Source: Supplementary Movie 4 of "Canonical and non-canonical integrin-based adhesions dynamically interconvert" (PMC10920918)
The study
The authors use live imaging of cultured C2C12 mouse myoblasts to study how different kinds of αVβ5 integrin-based cell-matrix adhesions are related. Focal adhesions contain paxillin; reticular adhesions (also called clathrin plaques) contain αVβ5 integrin but lack paxillin, and were already known to help hold cells to the substrate during mitosis.

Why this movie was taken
It follows adhesion sites of a cell that the paper describes as in cytokinesis at 0 min and later respreading. The cells stably express β5 integrin-iRFP and EBFP2-paxillin (focal adhesion marker), were grown for 48 h, and received no drug treatment. Spinning disk confocal imaging. Left panel, β5 integrin; middle, paxillin; right, merge (integrin magenta, paxillin green). The small white box is enlarged at the lower left of each panel. One frame per 5 min; the printed clock runs from 0 to 55 min in the usable frames (the supplement states 65 min in total). Scale bar 10 µm.

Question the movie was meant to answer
How are β5 integrin and paxillin distributed at the boxed adhesion sites over time after division, and does either distribution change?

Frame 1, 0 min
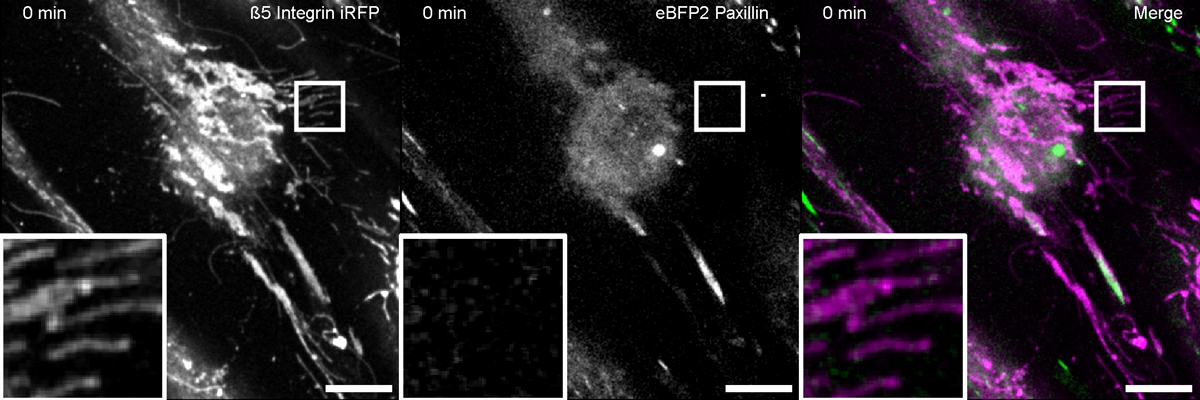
This C2C12 myoblast grips its substrate through αVβ5 integrin, which binds matrix ligands such as vitronectin and can serve two kinds of adhesion. In focal adhesions, paxillin and other adaptors couple integrin to contractile actin. Reticular adhesions keep the integrin with clathrin-associated proteins but lack talin and paxillin (PMC10225744). In other work, cells entering mitosis disassemble most focal adhesions and round up, while reticular adhesions and retraction fibres keep them tethered, and daughters respread along those fibres (PMC7614879). The movie asks whether integrin sites left through division stay paxillin-free or later recruit paxillin.

The cell, described as in cytokinesis, is compact and still anchored largely by paxillin-poor integrin: β5 forms dense, branched patches beneath the body and thin strands reaching past its edge, while paxillin is mostly diffuse in the cytoplasm. In the box, several roughly parallel β5 strands carry no paxillin above noise. They are probably reticular adhesions or integrin-rich retraction fibres, which shape alone cannot separate. Paxillin is not absent everywhere: elongated streaks at the lower tail carry both proteins, as in focal adhesions, though their owner is uncertain. The bright round paxillin spot in the body lacks matching β5, so is probably an aggregate or vesicle. A second paxillin-filled body adjoins this one across a dimmer waist; it is probably the sister cell, and the waist the cleavage site, though no furrow is seen closing.

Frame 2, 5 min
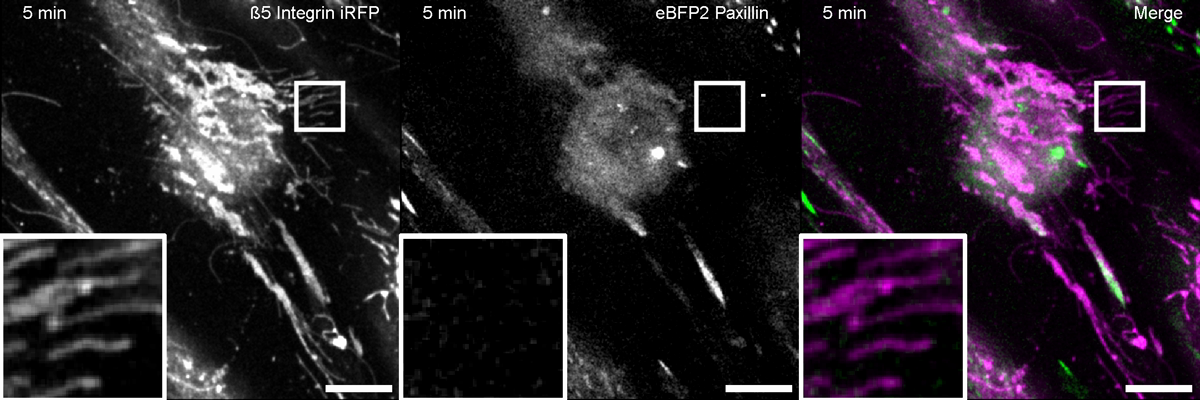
The cell still holds the boxed sites through integrin alone: the parallel β5 strands keep their places and the paxillin channel there stays at noise. Five minutes is long enough for paxillin to assemble into an adhesion, so the persistence of these strands without it suggests a stable, paxillin-poor state rather than focal adhesions caught midway through assembly.

Elsewhere, the cell may be starting to rebuild paxillin-based contacts. At its margin below the box, a small paxillin spot has become a short, elongated streak with little matching β5. This is probably a young focal adhesion lengthening under actomyosin tension, perhaps using other integrins such as β1, which are not labelled here; one interval cannot exclude a moving paxillin-rich particle. Faint cytoplasmic paxillin also reaches slightly farther along the edge facing the box, possibly early respreading. The large β5 patches under the body barely change, so integrin anchorage is largely maintained.

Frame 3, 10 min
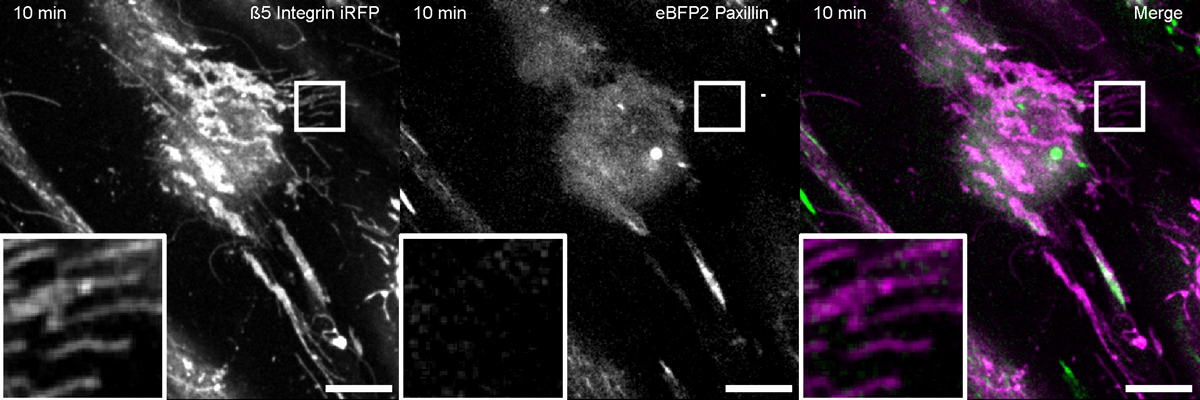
The cell keeps its boxed contacts in the integrin-only state: the β5 strands hold their places for a second interval, and the paxillin there is scattered signal that does not follow them, so there is no recruitment yet. The broad β5 patches under the body also persist, as expected for long-lived reticular adhesions.

Respreading may instead be starting at the lower margin, away from the box. There, faint cytoplasm now reaches toward a branched β5 patch that lay outside the body, and a fine paxillin streak about 1 µm long has appeared beside that patch. This could be a nascent adhesion forming as the cell returns to integrin it had left on the substrate, though it is a single frame. The older, brighter paxillin streak on the margin above it persists, but has not clearly grown.

The adhesion at the base of the tail shows the two proteins behaving differently. Its outer tip has lost about a quarter of its paxillin signal since 5 min, while β5 there stays strong. Paxillin may be leaving as tension on that site falls, with integrin staying behind, though a single interval could also reflect a small focus change.

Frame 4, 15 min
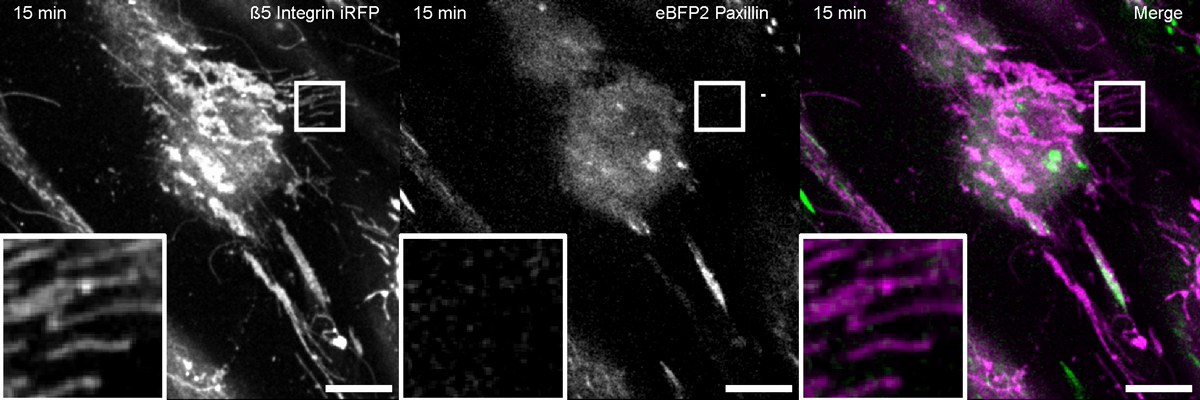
The cell is respreading locally at its lower margin, while the boxed contacts stay integrin-only. Cytoplasmic paxillin has moved out about 3 µm over two intervals to reach the branched β5 patch that lay outside the body, and two small paxillin structures now sit on or beside it: the fine streak first seen at 10 min and a new speck. These are probably nascent adhesions made where the cell meets integrin already on the substrate.

In the box, the β5 strands stay essentially in place and the paxillin there is still unpatterned noise. The body edge facing the box has not advanced, and its paxillin-rich bump has dimmed, so respreading is regional and has not yet come this way. Continued β5 without recruitment over three intervals favours a stable paxillin-free attachment, though it does not separate reticular adhesions from retraction fibres.

The older streak on the margin has held its position, which makes a substrate-anchored young focal adhesion likelier than a drifting particle. At the base of the tail, paxillin resolves into small puncta as its outer tip keeps dimming, perhaps as contacts there remodel. A second bright paxillin body now sits against the round one. Without matching β5, both are probably aggregates or vesicles, and the newcomer may simply have moved into focus.

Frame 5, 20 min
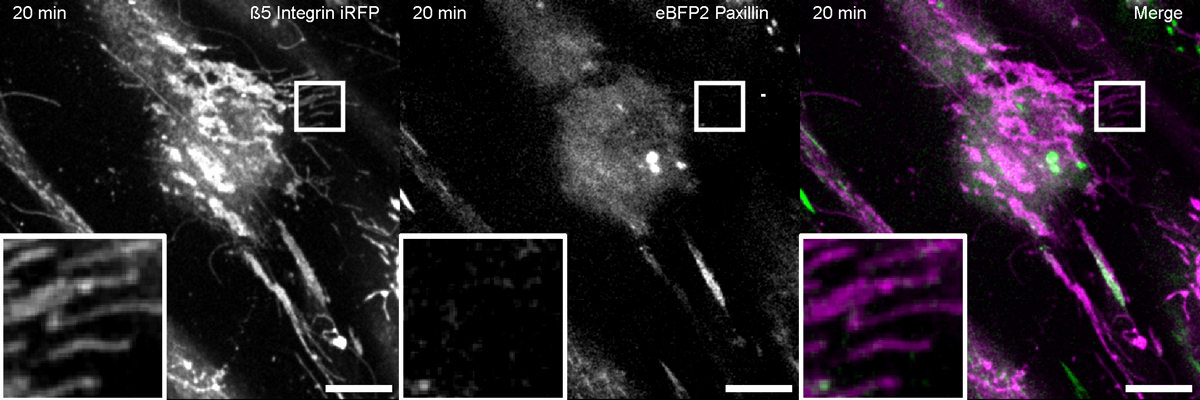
The cell still holds the boxed strands by integrin without organised paxillin, but one small contact is forming at the corner of the box. A compact paxillin punctum has appeared there, about twice as bright as the strongest noise in the box. It lies on a β5 spot that has itself brightened since 10 min, so both proteins are gathering at a point and not along an existing strand. This is probably a nascent adhesion, although one frame cannot show whether it will last. The long β5 strands keep their layout and their paxillin remains near noise.

Paxillin is also changing at the tail. Along the β5-rich strand just below the cell body, a thin paxillin streak, barely visible at 15 min, is now clearer and has a bright punctum at its upper end, while the puncta at the tail base have dimmed. Paxillin may be joining integrin already in place there as tension shifts, though a small focus change could contribute.

At the lower margin, diffuse cytoplasmic paxillin fills in around the specks on the branched β5 patch, so the local spreading there is continuing. The edge facing the box has not advanced.

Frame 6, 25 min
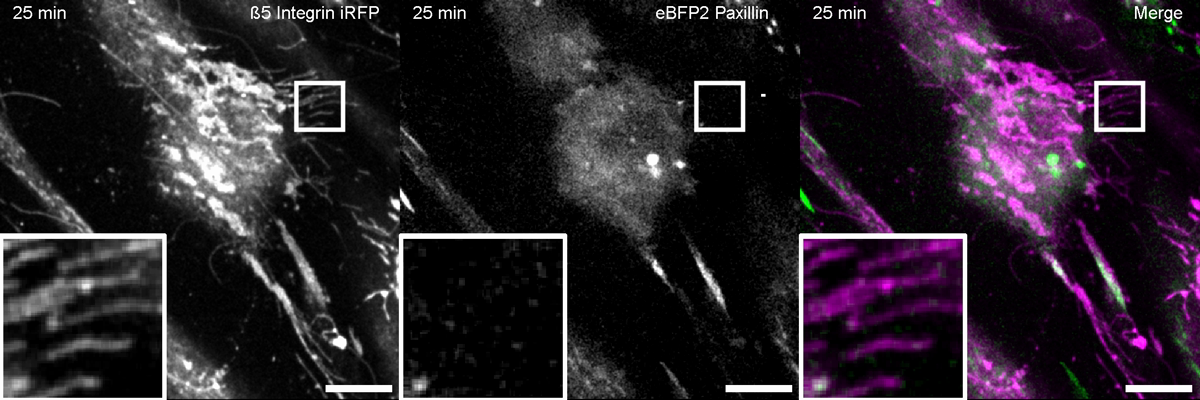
The cell is now building a paxillin-containing adhesion on integrin that was already in place. At the tail, the β5 strand just below the body carried only a thin paxillin streak at 20 min; it now bears a short, bright, elongated one, continuous with the cytoplasm, where both proteins overlap. The strengthening over two intervals makes real recruitment likelier than the focus change I raised earlier, and the neighbouring tail streak does not brighten with it. Cytoplasm has extended down to this strand in the same interval, so arrival of the cell body may be what supplies the adaptors. Rising actomyosin pull along the tail is a probable partner, but force is not measured here.

A small paxillin punctum has also sharpened at the cell edge facing the box, possibly a nascent adhesion as the cell prepares to respread, though the edge itself has not clearly advanced. Within the box, the β5 strands remain free of paxillin. The corner punctum persists and is brighter, and the β5 spot beneath it has also brightened strongly. A small contact containing both proteins is therefore assembling there, unlike the strands, where integrin stands alone.

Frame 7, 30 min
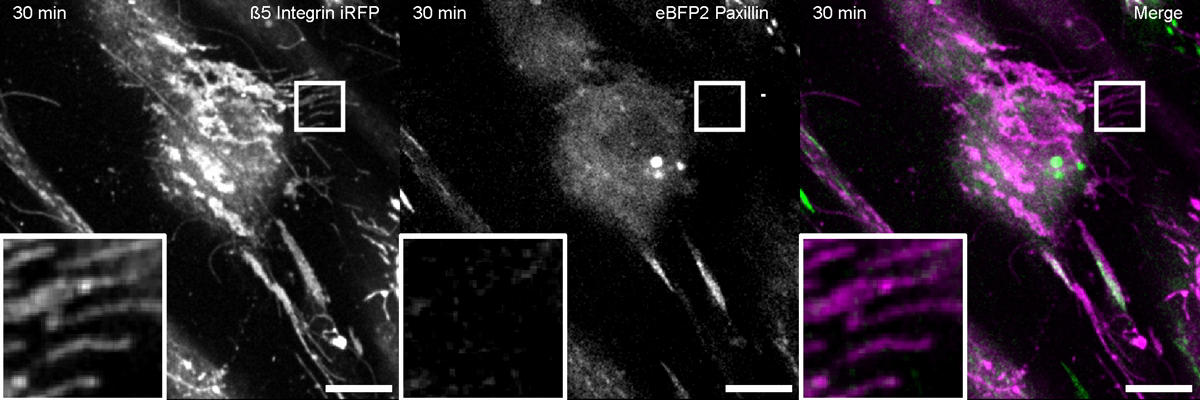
The cell is keeping and apparently lengthening its tail adhesion while its newest paxillin contacts near the box turn over. The paxillin streak on the β5 strand just below the body now reaches roughly 1.5 µm farther along that strand as a narrower, tapering line. This fits a focal adhesion maturing along a pulled integrin track, probably under actomyosin tension, although slight refocusing could also shift where its signal is brightest.

At the edge facing the box, the sharp paxillin punctum of 25 min has faded without the edge advancing. Fainter specks now lie nearer the box, over the inner ends of β5 strands. Nascent adhesions often disassemble within minutes unless tension stabilises them, so the cell may be making and losing trial contacts as it probes outward.

The corner contact in the box shows the same instability: its paxillin has dropped nearly to noise, while the β5 spot that brightened with it remains. Paxillin can thus leave and the integrin cluster stay behind, within one interval. The long β5 strands keep their layout and are still paxillin-free, so after 30 min these sites hold integrin without organised paxillin.

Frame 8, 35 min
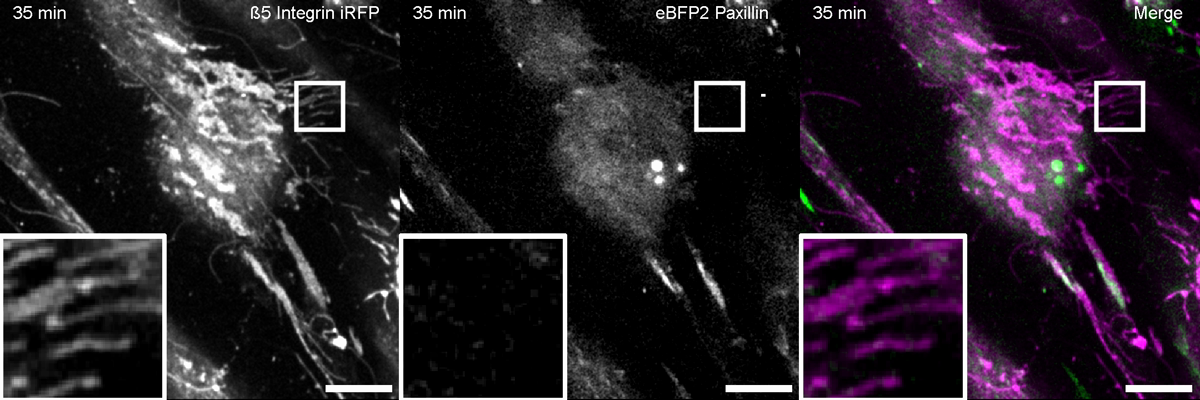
The cell is still reinforcing its tail adhesion, while the boxed sites stay integrin-only. The paxillin streak on the β5 strand just below the body has stopped being a fine taper: its far end is broader and brighter, and a fainter parallel thread lies beside it. More paxillin is probably joining this focal adhesion along the same integrin track. Bundling of actin under tension could widen it in this way, but actin is not labelled and refocusing could contribute.

In the box, the β5 strands keep their layout, and the few dim paxillin pixels near its upper corner do not follow them. The same cell is therefore assembling paxillin at the tail, so the boxed sites do not simply lack it because paxillin assembly is shut off cell-wide.

The paxillin spot on the margin below the box stays compact and has not lengthened, resembling the round bodies nearby, so my young-focal-adhesion reading is now weaker. The edge facing the box has not advanced.

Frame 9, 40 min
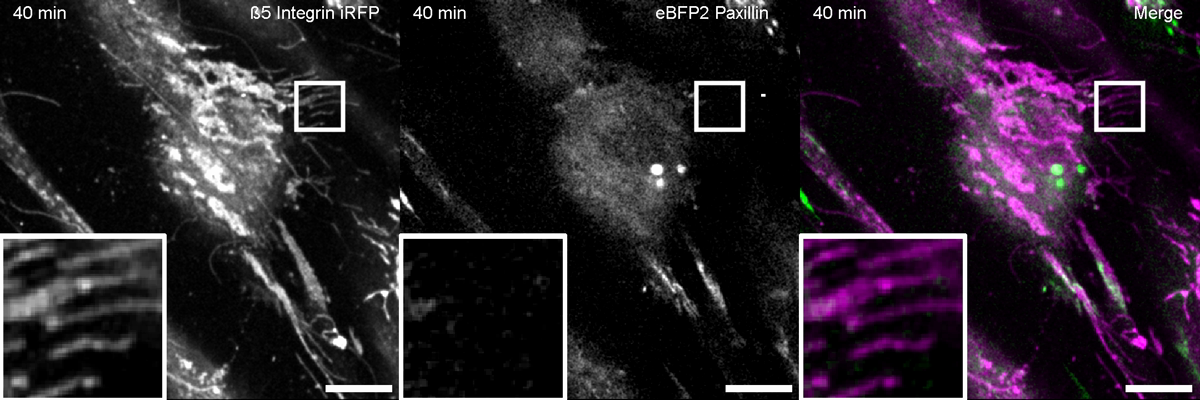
The cell is extending its tail adhesion into a set of finer contacts. The paxillin streak just below the body, a compact bar at 35 min, now continues nearly 3 µm farther along the β5 track as several thin, roughly parallel threads, with a faint haze of paxillin and β5 beside them. Paxillin is probably being added along several actin bundles as cytoplasm moves into the tail, an early, local form of respreading; actin is not labelled. The splitting argues against my suggestion that one adhesion was widening by bundling. The neighbouring streak changes little in position, so this is not a tail-wide response.

Paxillin is also reaching the threshold of the box. Just inside the body-facing border, a patch above noise covers the root of the thick β5 band, and a brighter paxillin spot sits immediately outside it on the neighbouring β5 ends, where fainter specks had gathered since 30 min. Recruitment is therefore probably beginning at the end of the strands nearest the body. Beyond this root, the β5 strands keep their layout and remain paxillin-free, and the spaces between them are still dark.

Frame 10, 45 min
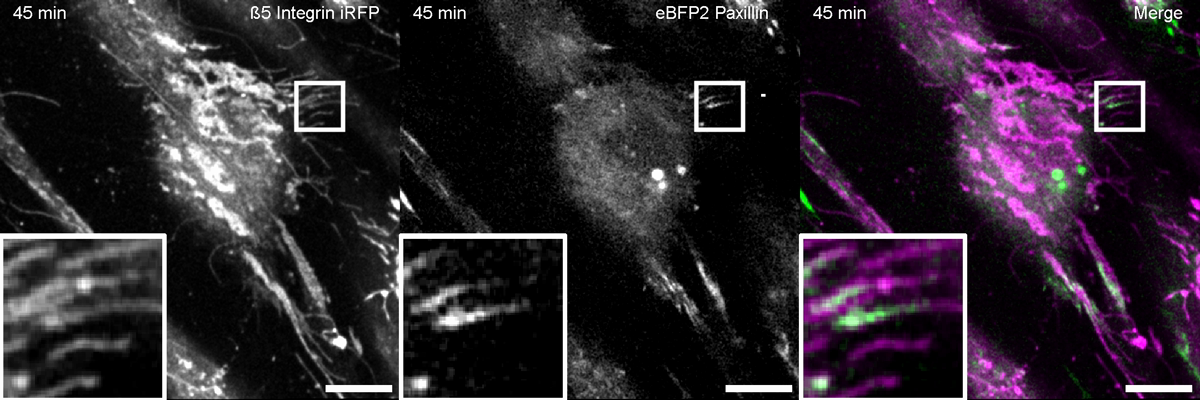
The cell is now recruiting paxillin onto boxed strands that had held integrin without it for 40 min, and it is spreading into the box as it does so. Within one interval, paxillin lines up in at least two tapering streaks, brightest toward the body, along β5 strands that keep their layout. Integrin was therefore in place first, and these contacts are acquiring focal adhesion composition. At the same time a faint β5 haze fills the dark spaces between these strands, as expected if a thin sheet of cell membrane has slid over them. β5 also rises on the converting strands, partly from this sheet. Talin and actin probably engage the β5 tails and paxillin follows as contractility returns after division, but none of these steps is labelled.

Recruitment is local. The lower β5 strand stays paxillin-free, and the space around it is still dark, so the sheet has not reached it. The patch at the root of the upper strands at 40 min lies where one streak now begins and was early recruitment. The corner β5 spot, which lost paxillin after 25 min, has a bright punctum again. Another paxillin streak appears on an edge near the waist, whereas the tail contacts extend only slightly.

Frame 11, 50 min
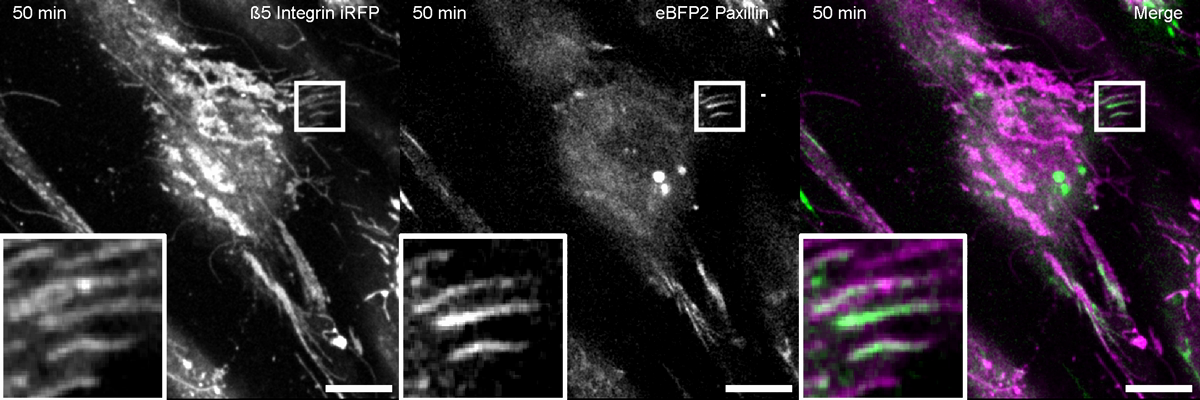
The cell is converting more of its boxed integrin sites into paxillin-containing adhesions as it spreads farther over them. The lower β5 strand, bare of paxillin at 45 min, now carries a continuous streak along most of its visible length. The faint β5 sheet that lay only between the upper strands has, in the same interval, filled the space around this one. The two earlier streaks persist, and the middle one has lengthened outward from about 1.6 to 2.6 µm. Neighbouring strands therefore switch within minutes of each other, each when the spreading cell reaches it, which probably brings the adaptors and actin that a bare strand lacks. Actin is not labelled.

The β5 strands keep their layout, so paxillin is joining integrin sites already there. They are not unchanged, however: β5 on the lower strand has risen by about a third above the haze around it, so more integrin is probably gathering as the adhesion forms. Conversion is incomplete: the outer strand ends stay paxillin-poor, and the corner paxillin punctum has dimmed. The body margin just below the box has also moved outward, so respreading here is visible and accompanies the switch.

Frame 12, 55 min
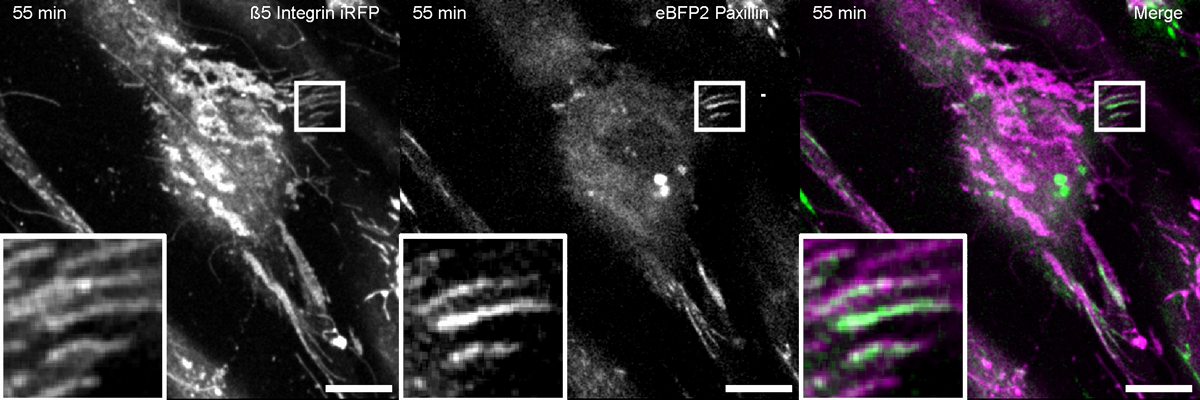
The cell is keeping its converted boxed sites as paxillin-containing adhesions and strengthening some more than others. The middle paxillin streak is brighter over more of its length and now about 3 µm long, reaching slightly farther out along its β5 strand, as expected if adaptors keep joining integrin under pull from the body. The upper streak persists. The lower one, continuous at 50 min, is dimmer and notched near its middle; it may be remodelling, but one interval of weak signal does not show disassembly.

The β5 strands keep almost the same layout but have become brighter. Above the haze around them, the middle and lower strands now carry nearly twice the β5 signal they had at 40 min, while β5 patches under the body are steady. Converting sites are thus probably gaining integrin as well as paxillin. The thin β5-bearing sheet still fills the spaces between the strands, having hardly widened since 50 min, so the cell now covers most of the box and its adhesions lie beneath a spread margin.

Paxillin was absent from the strands for 40 min and has now lasted 10 min, which favours focal adhesion assembly on pre-existing integrin. Without a clathrin marker, reticular adhesions and retraction fibres remain possible starting structures.

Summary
C2C12 myoblasts grip the matrix through αVβ5 integrin, which can sit in paxillin-free reticular adhesions or in focal adhesions, where adaptors such as paxillin link it to actin. At 0 min the cell, described as in cytokinesis, was compact and held largely by paxillin-poor β5 patches and strands, with paxillin mostly diffuse and a few tail streaks carrying both proteins. The cell then respread region by region, and paxillin assembled where it arrived. Its lower margin advanced about 3 µm to a β5 patch by 15 min, with small paxillin specks there. A tail strand just below the body gained a clear paxillin streak by 20–25 min, which became several thin threads by 40 min. Small paxillin contacts came and went near the box from 20 min. The boxed strands stayed paxillin-free until about 40 min, when paxillin reached their roots; they gained at least two streaks at 45 min and a third at 50 min, as a thin β5-bearing sheet of the cell filled the spaces between them. Returning contractility probably helped, since high contractility favours β5 in focal adhesions in other cells (PMC9234671), but neither actin nor force was labelled.

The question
At the boxed sites, β5 was present throughout in nearly the same strands, while paxillin changed from noise (0–35 min, strand roots at 40 min) to streaks along those strands (45–55 min). Existing integrin sites therefore acquired focal adhesion composition. β5 kept its layout but not its amount: signal on the middle and lower strands, above the surrounding haze, nearly doubled between 40 and 55 min, so integrin was probably added too. The movie answers the question clearly for this box; 40, 45 and 50 min are decisive. It answers the wider relationship only partly. The supplement calls the site a mitotic reticular adhesion, but without a clathrin marker the strands could also be retraction fibres; stable layout does not exclude exchange of integrin molecules; and this is one cell, with the last 10 min of the stated sequence unseen.

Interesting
First, conversion followed the advancing cell. Within the box the upper strands gained paxillin when the sheet covered them at 45 min, and the lower strand when it was covered at 50 min; the tail strand switched about 20 min earlier, when cytoplasm reached it. In the companion movie of a migratory retraction fibre, actin-labelled protrusion likewise covers β5 strands as paxillin appears. Arrival of actin may set the timing, though five-minute frames cannot order the two events. Faster imaging with actin and a membrane marker, or briefly inhibiting myosin or Arp2/3, would test it.

Second, most large β5 patches under the body remained without matching paxillin at 55 min, although peripheral strands converted. Being covered by cell is therefore not enough. Conversion may need radial actin pull, or these patches may keep a clathrin coat that blocks it. I am fairly confident of the difference, but later conversion is possible. Adding a clathrin or AP2 marker and following cells for hours would help.

Third, a β5 spot at the corner of the box brightened together with a paxillin punctum at 20–25 min, lost the paxillin by 30 min while β5 stayed, and regained it at 45 min. A failed focal contact may thus leave integrin behind for reuse. This is a single spot, so my confidence is modest. Tracking many such spots, with talin labelled, would show whether it is common.

